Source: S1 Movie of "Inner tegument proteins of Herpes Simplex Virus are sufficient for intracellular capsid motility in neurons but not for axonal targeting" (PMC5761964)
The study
The authors infect epithelial cells and cultured adult mouse sensory neurons with herpes simplex virus 1 (HSV-1), either parental or lacking the viral proteins pUL36, pUL37 or pUL20, and ask what these proteins do in the movement of viral capsids inside cells and their delivery to axons.

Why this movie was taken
It is the parental-virus reference for the deletion mutants. Vero cells (monkey kidney epithelial line) were infected with HSV1(17+)Lox-CheVP26 (10 pfu/cell), in which the small capsid protein VP26 carries mCherry. Only the mCherry channel is shown, with contrast inverted, so capsid signal is dark on white. Single panel, live confocal imaging at 37°C between 8 and 10 h after infection, 5 images per second for about 48 s; the clock is printed in the frames. Scale bar 5 µm. Capsids were tracked automatically: each coloured line is a track and an open circle marks its front. Per the methods, nuclear capsid fluorescence was removed before tracking; no cell outline or nucleus is labelled in the frames.

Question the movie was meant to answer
How do individual capsids of the parental virus move in the cytoplasm, over what distances and in what manner?

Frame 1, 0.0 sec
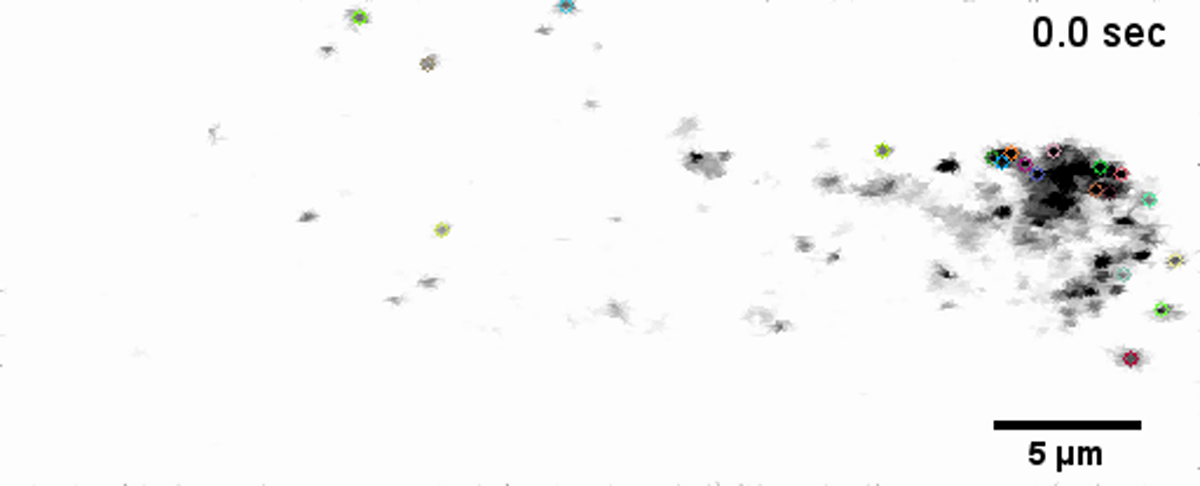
The Vero cell is 8 to 10 h into infection, when it is producing progeny HSV-1 capsids. From other work, these protein shells of about 125 nm are assembled and packed with DNA in the nucleus, then leave through the nuclear envelope. In the cytoplasm they acquire tegument, including pUL36 and pUL37, and bud into membranes derived from the trans-Golgi network or endosomes before release. Because cytoplasm is too crowded for such large particles to diffuse far, they rely on dynein and kinesins moving along microtubules; one capsid can bind both [PMC2900298]. VP26-mCherry marks the capsid shell alone, so a spot may be a naked or an enveloped particle, or several unresolved ones.

Capsids are already unevenly distributed: many crowd into a patch roughly 6 µm across, while sparse single spots lie up to about 25 µm away. With nuclear signal removed before tracking, the patch is probably a cytoplasmic gathering site, perhaps near assembly membranes, although no membrane is labelled. Infection disrupts the microtubule-organizing centre and lets microtubules grow from new sites, including the trans-Golgi network [PMC7503644], so inward movement cannot simply be read as dynein. Tracked capsids occur both in the patch and far from it, but no paths exist yet. The movie will test whether parental capsids make long directed runs, jiggle locally or stay held, the reference for the mutants.

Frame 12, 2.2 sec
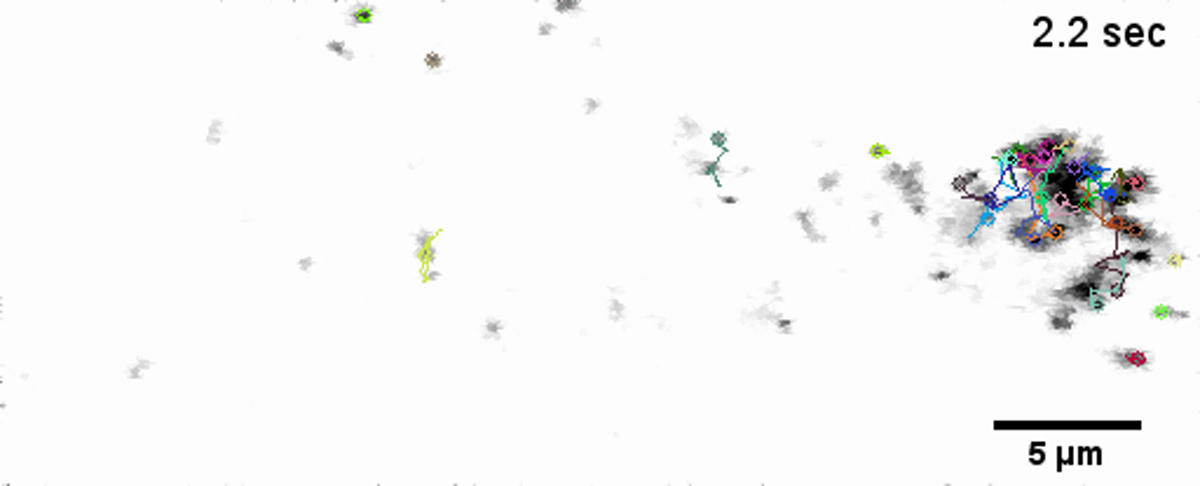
Capsids already fall into at least two classes, held and mobile. Several isolated ones, including two far out in the periphery and one just beyond the patch, shift by only a few tenths of a micron in 2.2 s, so they are probably tethered to membrane or cytoskeleton, or between motor engagements.

In the patch, capsids rearrange from frame to frame and leave short, sharply turning tracks, some spanning 2 to 3 µm, while the patch persists. Thermal motion would hardly carry 125 nm shells that far, so motors are probably involved, with both dynein and kinesins able to act. Crowding, however, lets the tracker jump between neighbours.

That doubt also applies outside. One peripheral track runs about 1.7 µm in 1.2 s, a microtubule-motor speed, then partly reverses, but other capsids lay along its path. Another's apparent 1 µm step ends where a neighbour already sat. Neither secures a directed run yet.

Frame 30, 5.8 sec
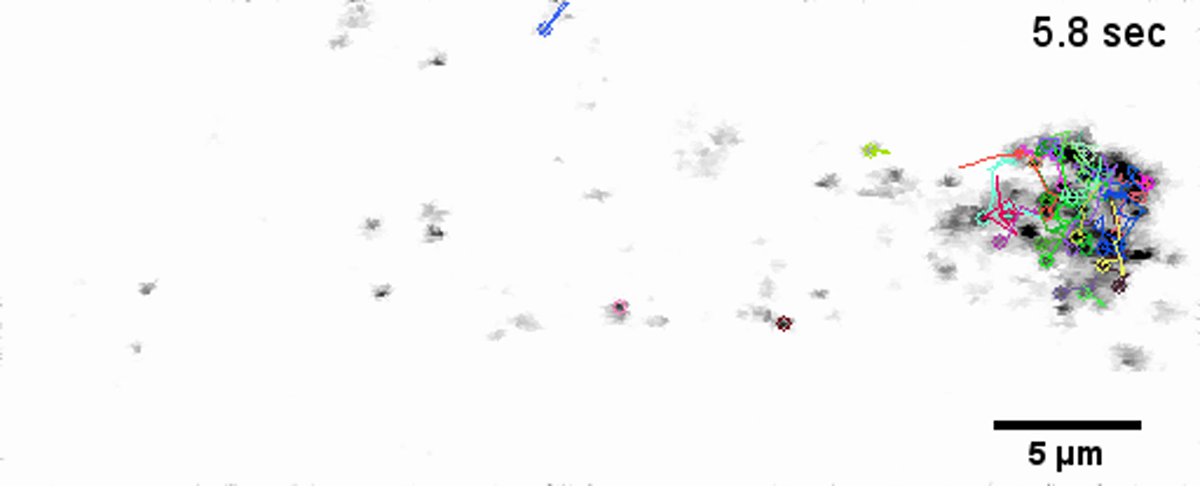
Held capsids prove durably held: one far in the periphery, one just beyond the patch and one beside its lower margin stay within a few tenths of a micron to 5.8 s, so they are probably anchored rather than pausing between motor steps.

Outside the patch, one capsid begins what looks like a directed run. This faint, untracked spot moves about 4 µm away from the gathering site between 4.4 and 5.8 s, near 3 µm/s, through cytoplasm that holds no other capsid along most of the path. Such speed and persistence fit a microtubule motor, a kinesin if plus ends point to the periphery; its start among neighbours is less certain. Another path shows how tracks can mislead: it flips 1 µm back and forth between two sites already occupied, probably mislinking.

Inside the patch, two tracks each advance about 2 µm in a fairly consistent direction over 1.2 s, roughly 2 µm/s; one then stalls. Several successive tracks also follow nearly the same line along the side away from the periphery, perhaps a shared microtubule, though hops between crowded neighbours could mimic this. Capsids redistribute while the patch stays put, consistent with local shuttling.

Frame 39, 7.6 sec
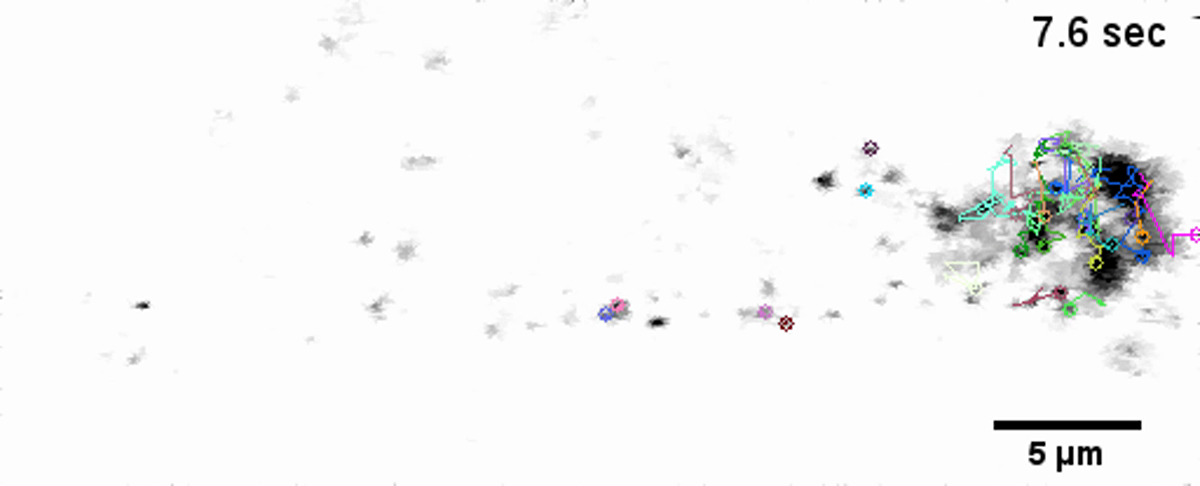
A parental capsid makes a long run away from the gathering site. The faint, untracked capsid that set out before 5.8 s covers a further 6 µm by 7.6 s at about 3.3 µm/s, almost straight and visible in every frame, with no other capsid on its path. Mislinking cannot explain it, so sustained motor transport toward the periphery is well supported; a kinesin is likely if microtubule plus ends point that way.

Other capsids stay held meanwhile. Two peripheral ones belong to a loose row about 14 µm long pointing toward the patch, perhaps along a shared microtubule bundle or membrane. In the patch, one at the edge away from the periphery and one at the lower margin keep within a few tenths of a micron from about 6.0 to 7.6 s, so anchoring is not just a peripheral state.

Just beyond the patch a long-held capsid's track jumps about 2.5 µm by 6.8 s, yet capsids occupied its old site and a midway site again by 7.2 s, so mislinking is more likely than a run. Inside the patch, some steps of 1.4 to 2 µm in 0.2 s imply 7 to 10 µm/s, faster than typical microtubule transport. Local shuttling remains plausible, but these paths overstate it.

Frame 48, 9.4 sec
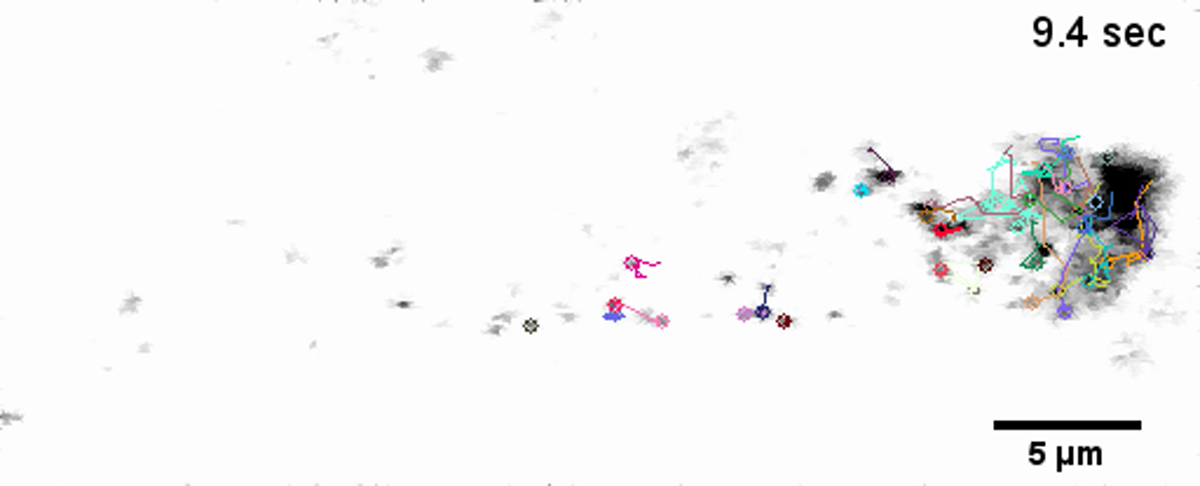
Directed runs and anchoring now coexist outside the patch. The long outward runner is last clear at 7.8 s, having covered about 10 µm since 4.8 s. A second untracked capsid leaves the lower side of the patch and moves about 3.7 µm outward between 8.2 and 9.4 s, near 3 µm/s. From 8.8 s another sets off from the row toward the patch, about 2 µm by 9.4 s at similar speed. Traffic therefore goes both ways, as expected if capsids can engage motors of opposite direction.

The drawn tracks capture none of these and instead show jumps. In the row, one capsid seems to travel 1.6 µm within 0.4 s, but a neighbour already sat at the endpoint and the starting site is still filled. A 1.2 µm step just beyond the patch has the same flaw. Smaller shifts could be real: one capsid in the row moves about 0.7 µm, and one above it drifts about 1 µm in 0.6 s, then jiggles.

Within the patch, a 2.4 µm jump in 0.4 s also lands on an occupied site. The densest signal now lies mainly on the upper side away from the periphery, having thinned below, so capsids redistribute inside a stable gathering site, or shift in focus.

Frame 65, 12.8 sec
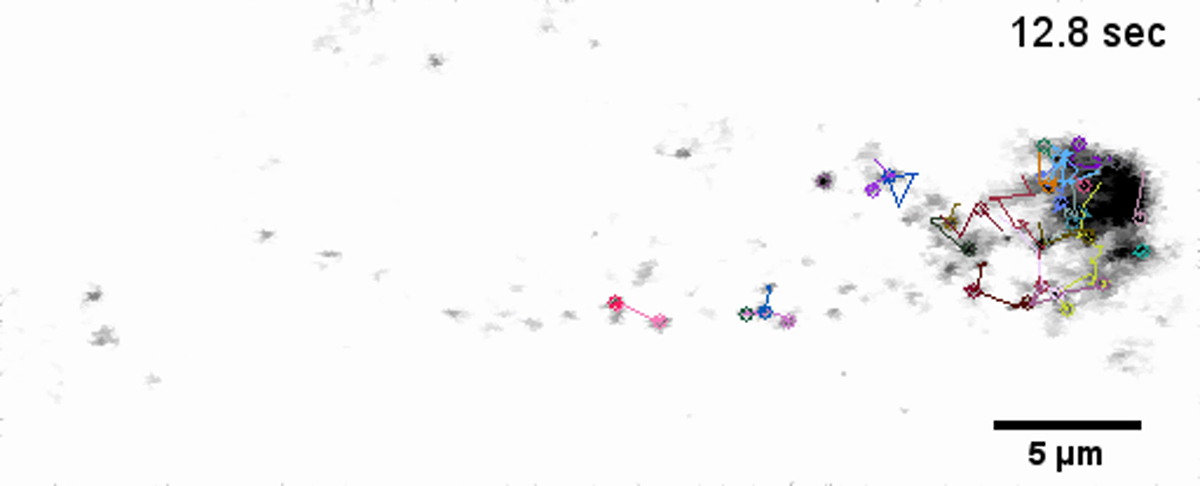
An untracked capsid completes a directed run toward the gathering site. It advances from the row at about 3 µm/s, covering nearly 3 µm between 9.4 and 10.4 s, roughly 5 µm since 8.8 s, and probably reaches the crowded edge by about 11 s. It passes other capsids without stopping, so runs and holding occur side by side on one route. Sustained speed and direction fit a microtubule motor.

Inside the patch, a capsid at the sparse lower margin facing the periphery is a possible shorter run. From 9.4 to 11.2 s its track covers about 2.9 µm with one sharp turn, roughly 1.6 µm/s, and its starting site looks empty as it leaves. It then stays at its endpoint to 12.8 s, as if a motor had disengaged or the capsid had docked. Another tracked capsid occupied the endpoint at 9.4 s, so mislinking remains possible.

Two capsids of the peripheral row have barely moved. A third, held until 10.6 s, seems to shift about 1.5 µm away from the patch, but neighbours already lay there and its old site is filled again by 12.8 s. The gathering site persists while its lower part thins further, by local redistribution or focus change.

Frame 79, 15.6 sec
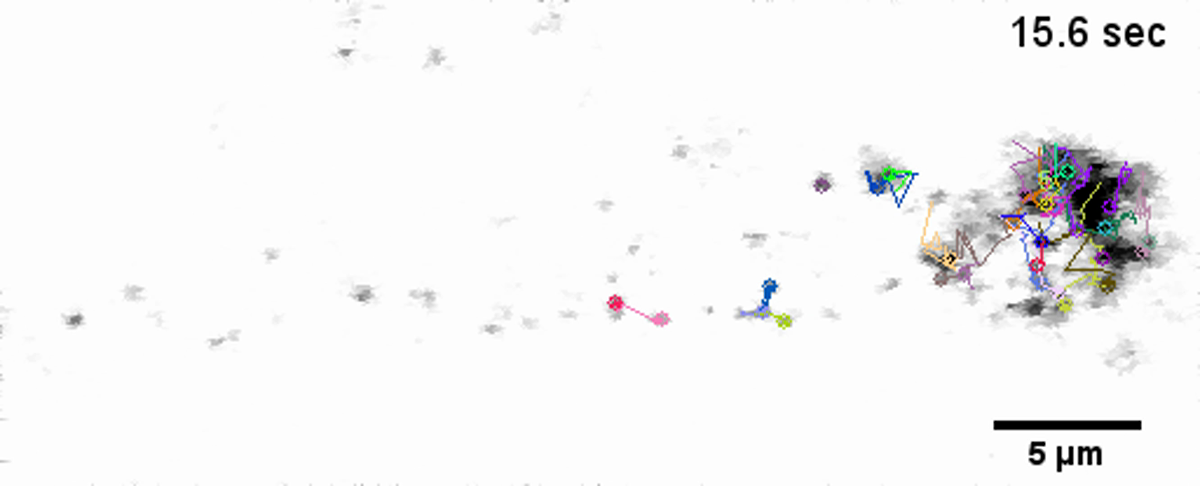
A far-peripheral capsid makes a clear inward run, although the overlay does not track it. From 14.2 to 15.6 s it is visible in every frame, moving steadily about 4.6 µm nearer the patch along a shallow line at about 3.3 µm/s. The sites it passes look empty before and after, so mislinking is unlikely. Steady speed over several microns fits microtubule transport; dynein is the likely motor if minus ends lie toward the patch, which no label reports.

In the peripheral row, two capsids remain held. Tracks beside them hop toward the patch, but the 1.5 µm final hops end where a capsid already sat at 12.8 s.

Inside the patch, one capsid moves about 2 µm net toward the lower margin in 1.4 s, then stays to 15.6 s. Another track starts along nearly the same line, perhaps a shared microtubule. Signal also returns at the lower margin while the dense core shrinks, so the earlier thinning there was reversible, through shuttling or focus change.

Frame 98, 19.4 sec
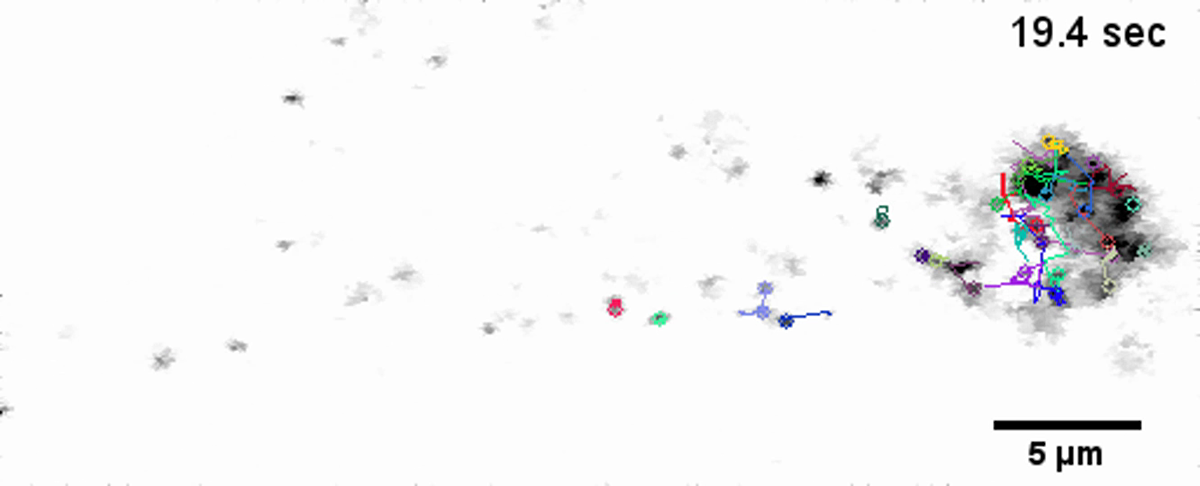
Long-range inward transport continues in the periphery. The far-peripheral runner goes on to about 16.2 s, nearly 6 µm since 14.2 s, and meets a capsid that had been creeping the same way. At 16.4 s they are unresolved; then one capsid leaves the meeting point and runs about 6 µm farther toward the row by 18.2 s, again near 3.4 µm/s, while signal stays behind. It may be the same runner or its neighbour, but either way capsids use one route in succession, probably a shared microtubule bundle.

Others stay anchored: two row capsids and one nearer the patch barely move. An apparent 1.5 µm run away from the patch again lands on an occupied site. Just beyond the patch, a compact spot gives way by 18.8 s to separate spots, later about 1.3 µm apart, probably unresolved capsids separating.

In the gathering site the dense core persists to 16.8 s, then breaks into several foci, while the patch keeps its overall extent, through shuttling or focus change. One track progresses about 3 µm net toward the lower margin between 16.8 and 19.4 s at just over 1 µm/s; motor transport is plausible, but crowding leaves identity uncertain.

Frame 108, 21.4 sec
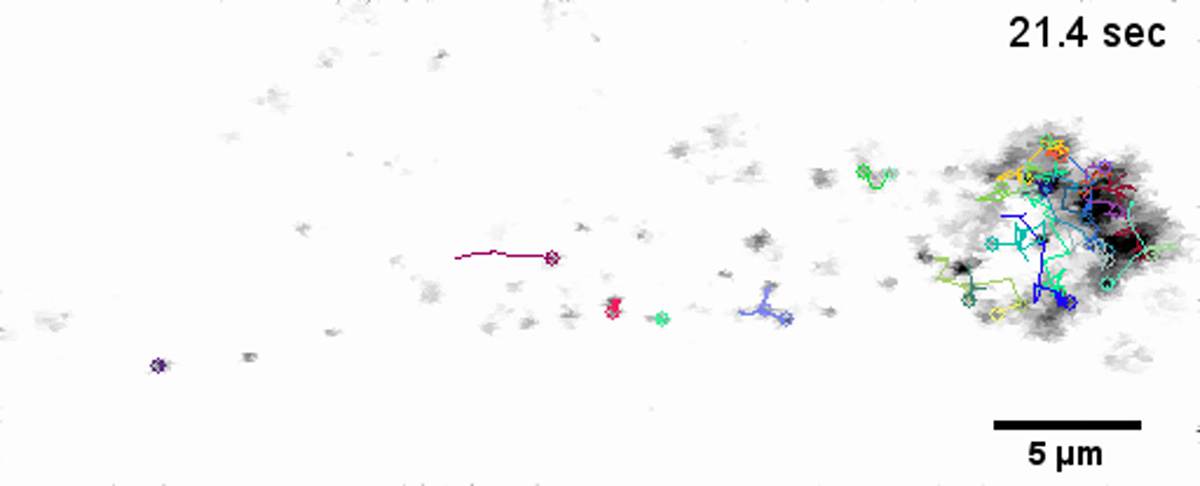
Long-range inward transport is again clear: one capsid in the mid-periphery runs about 5 µm toward the gathering site between 19.8 and 21.4 s, tracked over its last 3.2 µm. It keeps a steady pace near 3 µm/s on a nearly straight line, and its path shows no earlier capsids, so mislinking is unlikely. Sustained speed and direction fit microtubule transport, by dynein if minus ends lie toward the patch.

A second, untracked capsid between the row and the patch changes state instead. It moves about 1 µm nearer the patch from 19.8 to 20.2 s, stays almost still until 20.8 s, then heads outward about 1.4 µm by 21.4 s. Pausing between opposite movements suggests that one capsid can disengage and re-engage, perhaps with a different motor, or reach a differently oriented microtubule.

Meanwhile two row capsids and one far-peripheral capsid stay within a few tenths of a micron, so held and running capsids coexist. In the patch, the dense upper focus facing the periphery thins while the side away from it stays dense, by redistribution or focus change.

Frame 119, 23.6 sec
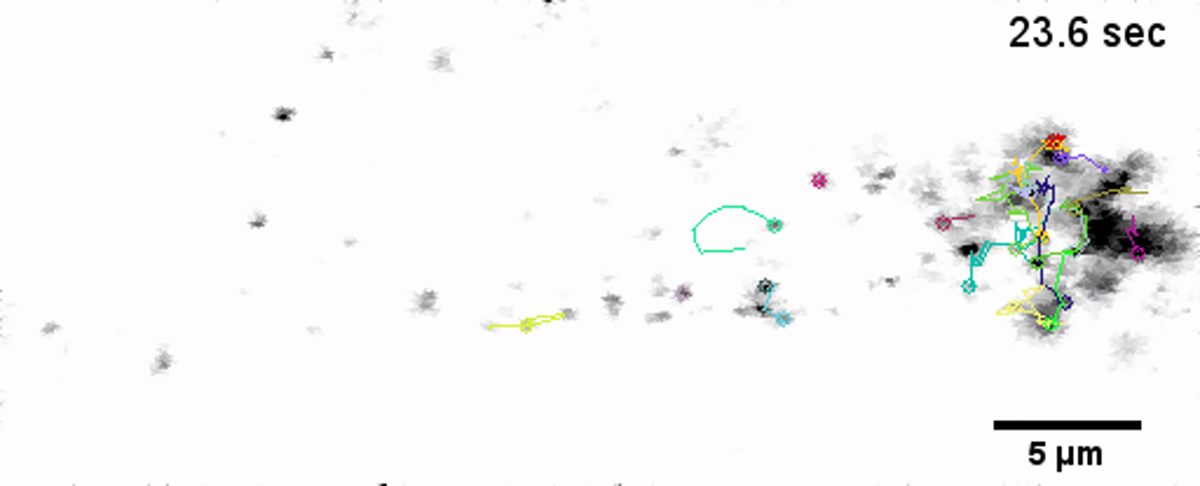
One capsid now shows transport in both directions. The capsid that left its pause at 20.8 s moves a further 2 µm away from the gathering site, slows at about 22.4 s, then curves back about 3 µm toward it by 23.6 s. The smooth path, near 3 µm/s before and after the turn, suggests a switch of motor or microtubule, since single capsids can carry both dynein and kinesin-1 [PMC2900298].

The inward runner does not slow or stop, although its track says so. The track steps sideways 1.5 µm at 22.4 s onto a row capsid already held there, but a spot continues ahead at the same pace, past this capsid, to 23.0 s. It has then covered about 8.5 µm since 20.4 s at a little over 3 µm/s, before merging with other row capsids. Passing held capsids on the way means that occupied sites do not block the route.

Other capsids remain held, including the far-peripheral one; a 2.5 µm hop within the row ends on an occupied site. Inside the patch, several tracks converge on the lower margin, strengthening the idea of a shared route or docking region, while dense signal persists on the side away from the periphery.

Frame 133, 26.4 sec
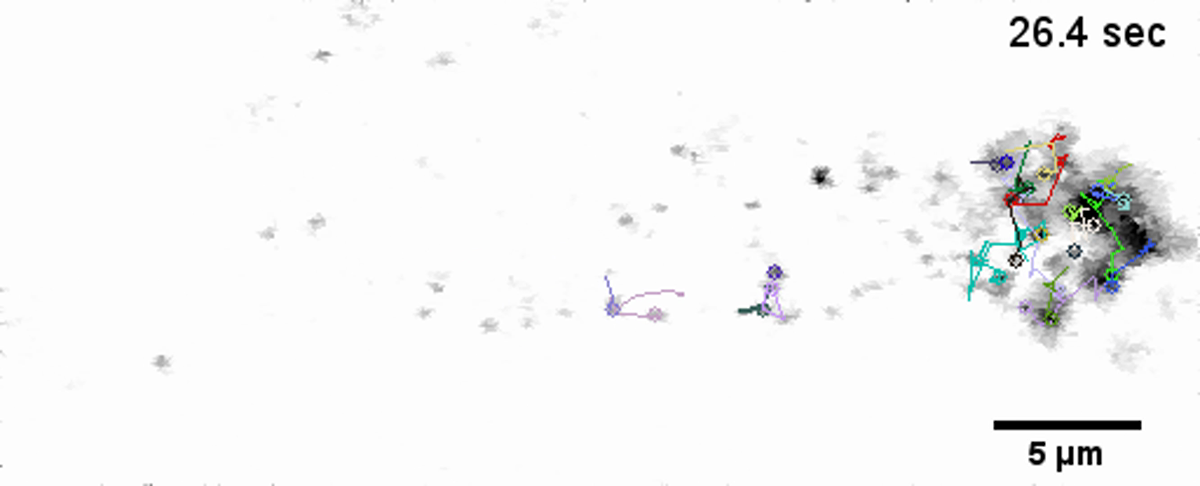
Long-range traffic starts in both directions in this interval. From 25.4 s an untracked capsid between the row and the patch moves outward, about 3 µm by 26.4 s at near 3 µm/s. Meanwhile a capsid leaves the row: its track heads about 2.3 µm off it between 24.0 and 25.4 s, and the spot then advances another 2.6 µm obliquely toward the gathering site by 26.4 s, with a second capsid just ahead. Opposed movement through the same region, at similar speed, fits capsids driven by opposing motors on one set of microtubules.

Held capsids coexist with these. One between the row and the gathering site stays within a few tenths of a micron, as does a far-peripheral one. A 2.5 µm track along the row again ends at an occupied site, so is probably mislinked. The bidirectional capsid cannot be told from its neighbours after 23.8 s.

Inside the patch, the dense region on the side away from the periphery thins into a crescent by 26.4 s. Two tracks move 1.5 to 3 µm to its lower end, where a capsid was already held. This fits local shuttling toward a docking region, but crowding could mimic it, and focus change could contribute to the thinning.

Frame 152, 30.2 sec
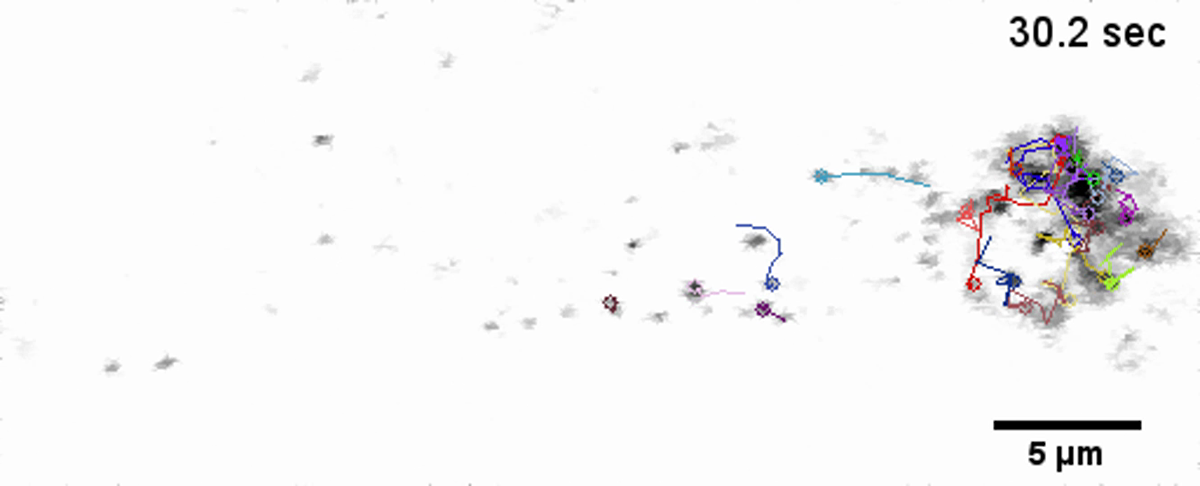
A capsid completes one of the longest runs so far, and it goes outward. The untracked capsid that set out at about 25.4 s covers a further 10 µm away from the gathering site by 29.4 s, about 12 µm in all at a steady 3.2 µm/s. At 26.8 to 27.0 s it meets a pair of capsids travelling inward along nearly the same line, and all continue past each other. Opposite runs on one line suggest a microtubule bundle carrying both directions, with a kinesin driving the outward one if plus ends lie toward the periphery.

In the far periphery, another untracked capsid advances about 2.7 µm inward between 27.0 and 30.2 s, in bursts of 1 to 2 µm/s with a near stop at 28.4 to 29.0 s, probably through intermittent motor engagement. It closes on a neighbour held within a few tenths of a micron. A tracked path of about 3.7 µm out from the patch crosses other capsids and ends where one already sat, so it adds little. A later 1.7 µm outward step from near the row reaches a site that looked empty.

Inside the patch, the crescent away from the periphery thins and density gathers in the upper part around a sparse centre, by redistribution or focus change.

